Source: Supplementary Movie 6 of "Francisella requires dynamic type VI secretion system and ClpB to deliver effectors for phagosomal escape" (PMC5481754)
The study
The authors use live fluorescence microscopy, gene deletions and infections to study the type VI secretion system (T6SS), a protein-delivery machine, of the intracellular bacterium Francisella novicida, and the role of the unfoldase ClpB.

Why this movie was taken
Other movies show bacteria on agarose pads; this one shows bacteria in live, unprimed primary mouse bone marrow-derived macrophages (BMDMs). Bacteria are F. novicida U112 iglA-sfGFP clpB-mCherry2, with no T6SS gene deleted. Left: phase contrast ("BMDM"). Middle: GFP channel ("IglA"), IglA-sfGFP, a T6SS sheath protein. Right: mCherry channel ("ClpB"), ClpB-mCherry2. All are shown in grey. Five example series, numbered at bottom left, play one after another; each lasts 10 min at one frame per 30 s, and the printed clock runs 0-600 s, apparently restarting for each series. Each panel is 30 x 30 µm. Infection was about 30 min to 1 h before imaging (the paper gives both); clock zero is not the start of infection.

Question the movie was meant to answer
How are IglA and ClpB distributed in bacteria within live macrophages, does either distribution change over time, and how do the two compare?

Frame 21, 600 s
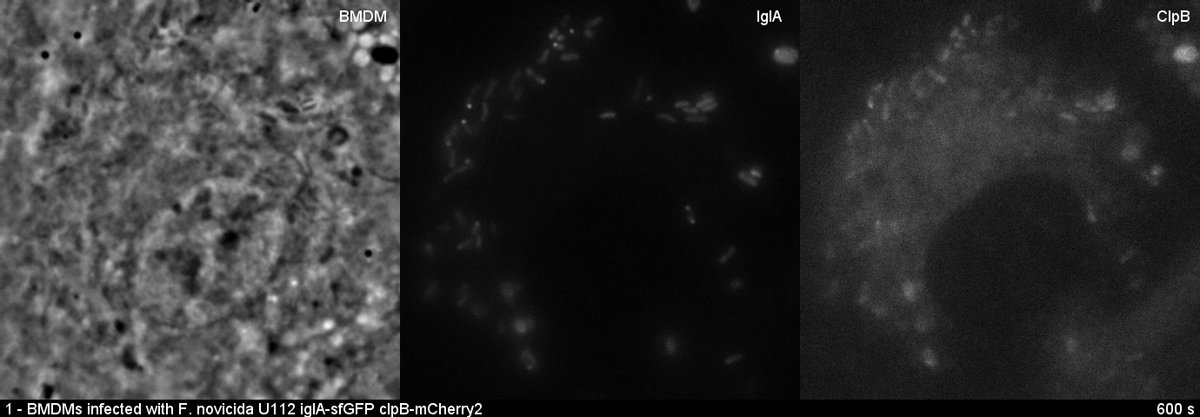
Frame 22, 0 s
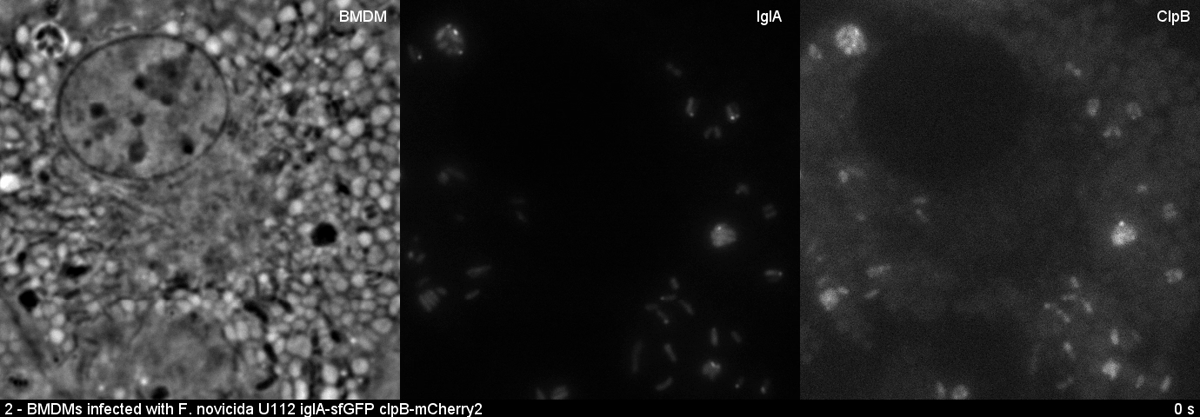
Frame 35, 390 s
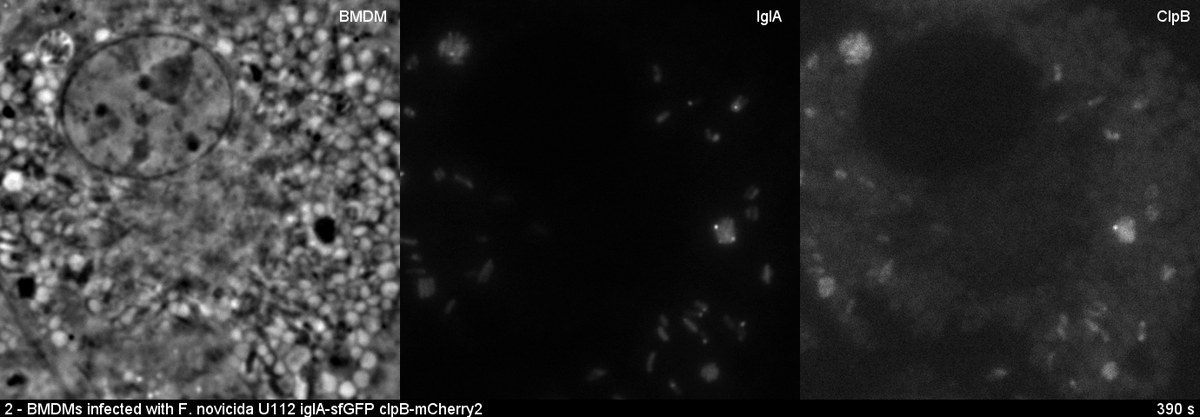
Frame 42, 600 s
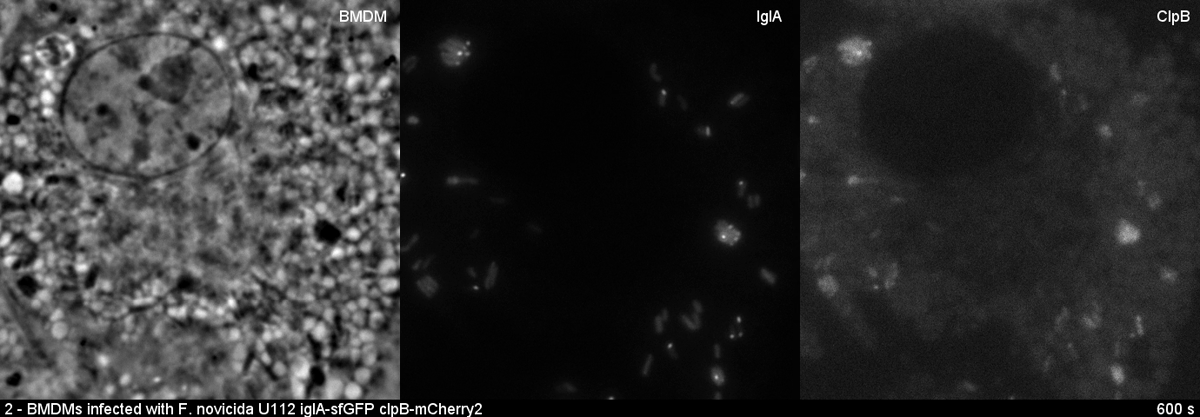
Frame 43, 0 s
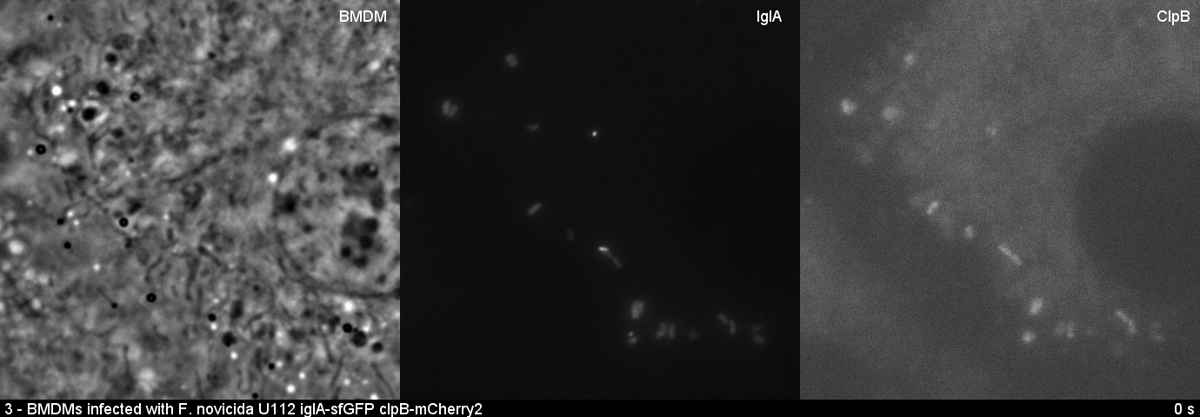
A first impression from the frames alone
A ClpB spot precedes the IglA gain by minutes and leaves before IglA does, the reverse of the usual order. Seen: the ClpB spot is present from 0 s to about 510 s (frame 39) and gone by 540-600 s. IglA under it is weak until about 270 s, becomes bright by 300 s, and remains bright at 600 s. Most trackable episodes in this movie run IglA first, then ClpB, then loss of both within one to two minutes. Established: ClpB is also a general disaggregase. Inference: a persistent aggregate or stalled sheath remnant may hold ClpB and later collect IglA, or a new sheath may form beside an old ClpB-bound deposit. If so, spent sheath can act as an aggregate that competes with productive recycling. Overlapping neighbours in a rotating group could mimic this.

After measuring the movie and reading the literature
A ClpB spot that outlasts the usual cycle
In one packed group of Francisella inside a macrophage, one spot of the recycling protein ClpB sat for at least 8.5 minutes on a faint spot of the secretion-sheath protein IglA, stayed unchanged when a 3.6-fold brighter IglA spot appeared there within 30 seconds, and then vanished while the IglA remained; whether both signals belong to the same bacterium cannot be told.

The decisive test is missing: this single-plane movie cannot show that the ClpB spot and the later IglA focus are in one bacterium. The sequence itself is seen once, in one group in one of five fields.

Francisella fires a contractile sheath made partly of IglA. The spent sheath is then taken apart by ClpB, so the normal order is IglA, then ClpB, then loss of both. In Movie 5 the main event in 10 of 10 series follows it, with ClpB visible 60-90 s after IglA. The finding claims one case in reverse.

The pixels support the sequence. On the edge of a packed group in field 2 a compact ClpB spot is present in 18 of 18 frames from 0 to 510 s, and absent by 540 s. Near it a faint IglA focus (amplitude about 51) is tracked from 30 to 270 s. At 300 s it is 192, stays at 169-193 until 510 s, and is still 134 at 600 s. ClpB does not follow: its mean is 122 before the step and 133 after. Frames are not duplicated and sampled frames are not saturated. ClpB stays sharp through the IglA step, and IglA stays sharp through the ClpB loss. Of 44 strong ClpB entries listed by an automated search of this movie, only this one exceeds eight frames, though hand tracing gave nine for a field 4 spot.

The heading needs a correction. Faint IglA was already there, and the ClpB spot is older than the recording. ClpB precedes a gain of IglA, not IglA itself.

Two readings are equally likely (40% each). In one, a pole still carrying a ClpB-bound remnant built a second sheath. Polar assembly is established by the paper, and 1 of 10 Movie 5 series shows a faint polar IglA focus followed by a bright assembly there. In the other, a neighbour's contracted sheath came to overlap the spot. Against the first: no extending sheath is seen, the gain is complete in one 30 s step, ClpB does not respond, the new IglA outlasts the paper's 2-3 min, the channels lie up to 0.28 µm apart before the step, and the group changes its turning at that moment. Against the second: the new focus is far brighter than any other in the group (65 against at most 40) and moves with ClpB for eight frames.

Field 4 has two lasting ClpB spots with little IglA, but 0 of 2 gained IglA later. An aggregate collecting IglA, and competition with recycling, are untested.

The source paper does not describe this event in what was read; it states that ClpB spots colocalize specifically with contracted sheaths. Polar unfoldase foci independent of the apparatus are known for ClpV-5. What is left as new is a single unresolved exception.

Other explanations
1. Two bacteria overlap, 40%. One carries the long ClpB spot, while a neighbour's contracted sheath moves, rotates or rises in at 300 s. For: packed, turning group about 1.9 µm wide; single plane; the group changed its direction of turning near 270-300 s; one of two nearby foci (filter responses 29 and 30) was no longer seen separately at 300 s; the step was complete within one frame and ClpB did not respond. Against: the bright focus sits where the faint one sat and follows ClpB within 0.2-2.3 px for eight frames; it is far brighter than any earlier focus in the group. Bacteria packed together could also move jointly.
2. A ClpB-bound general aggregate to which soluble IglA is added, as the first reader proposed, 10%. For: ClpB is a general disaggregase; long ClpB spots occur in field 4. Against: an aggregate should gain IglA gradually; nothing marks it as an aggregate. Competition with recycling was not tested.
3. A host autofluorescent granule touching the group, 5%. For: peripheral, steady in red, weak in green, and the channels slightly offset. Against: it turned with the group and coincided with the IglA focus.
4. Channel bleed-through, focus change, bleaching or display scaling, under 5%. Bright ClpB in field 4 gives almost no green, and bright IglA after 540 s gives no red spot; the group's ClpB falls only slowly (94 to 77 over 600 s).

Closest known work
PMC5481754 (opened): same strain and movie; IglA then ClpB on contracted sheaths; does not report this persistence or order.
PMC6394029 (opened, passages), the nearest other paper: in Burkholderia thailandensis ClpV-5 forms polar foci even without the T6SS-5 cluster, and its foci are less dynamic than ClpV-1. Same: an unfoldase focus at the pole not tied to the sheath. Different: another unfoldase and species, and no sheath label in the passages read. Left as new: one time course in which a lasting ClpB spot gains, at its place, a bright IglA focus and then disappears before it.
PMC7182274 (opened, passages): Francisella ClpB's sheath role is separable from DnaK-dependent disaggregation. Relevant to the aggregate reading; the passages read contain no such time-lapse.
PMC6112618 (abstract only): E. coli aggregates deposited at poles last for generations after stress. Different: no secretion system.
PMC3636022 and PMC6063899 (abstracts only): polar aggregate localization in E. coli; clpB mutants of other Francisella subspecies defective in secretion. Neither abstract describes this sequence.

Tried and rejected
Neighbour tracing, to ask whether an existing bright focus moved into place at 300 s: none bright enough at 270 s, but one nearby focus was no longer separate at 300 s and out-of-focus arrival cannot be excluded. Group-wide IglA sum: did not rise with the new focus (42050 to 41354), which neither supports nor excludes redistribution because the focus is a small part of the total. G/R ratio maps: low ratio at the spot before 300 s, but no identifiable single bacterium. Movie 3 persistence search: low contrast in a merged display, inconclusive. Automated ClpB run lengths: 44 entries, of which 1 exceeds eight frames; this one, listed as 20, includes two final frames of group texture (18 real), the field 4 list is contaminated by host background, and hand tracing of a field 4 spot gave nine frames. Movie 5 series 7 in the automated table tracked a second event, so its main event was read from the pictures.

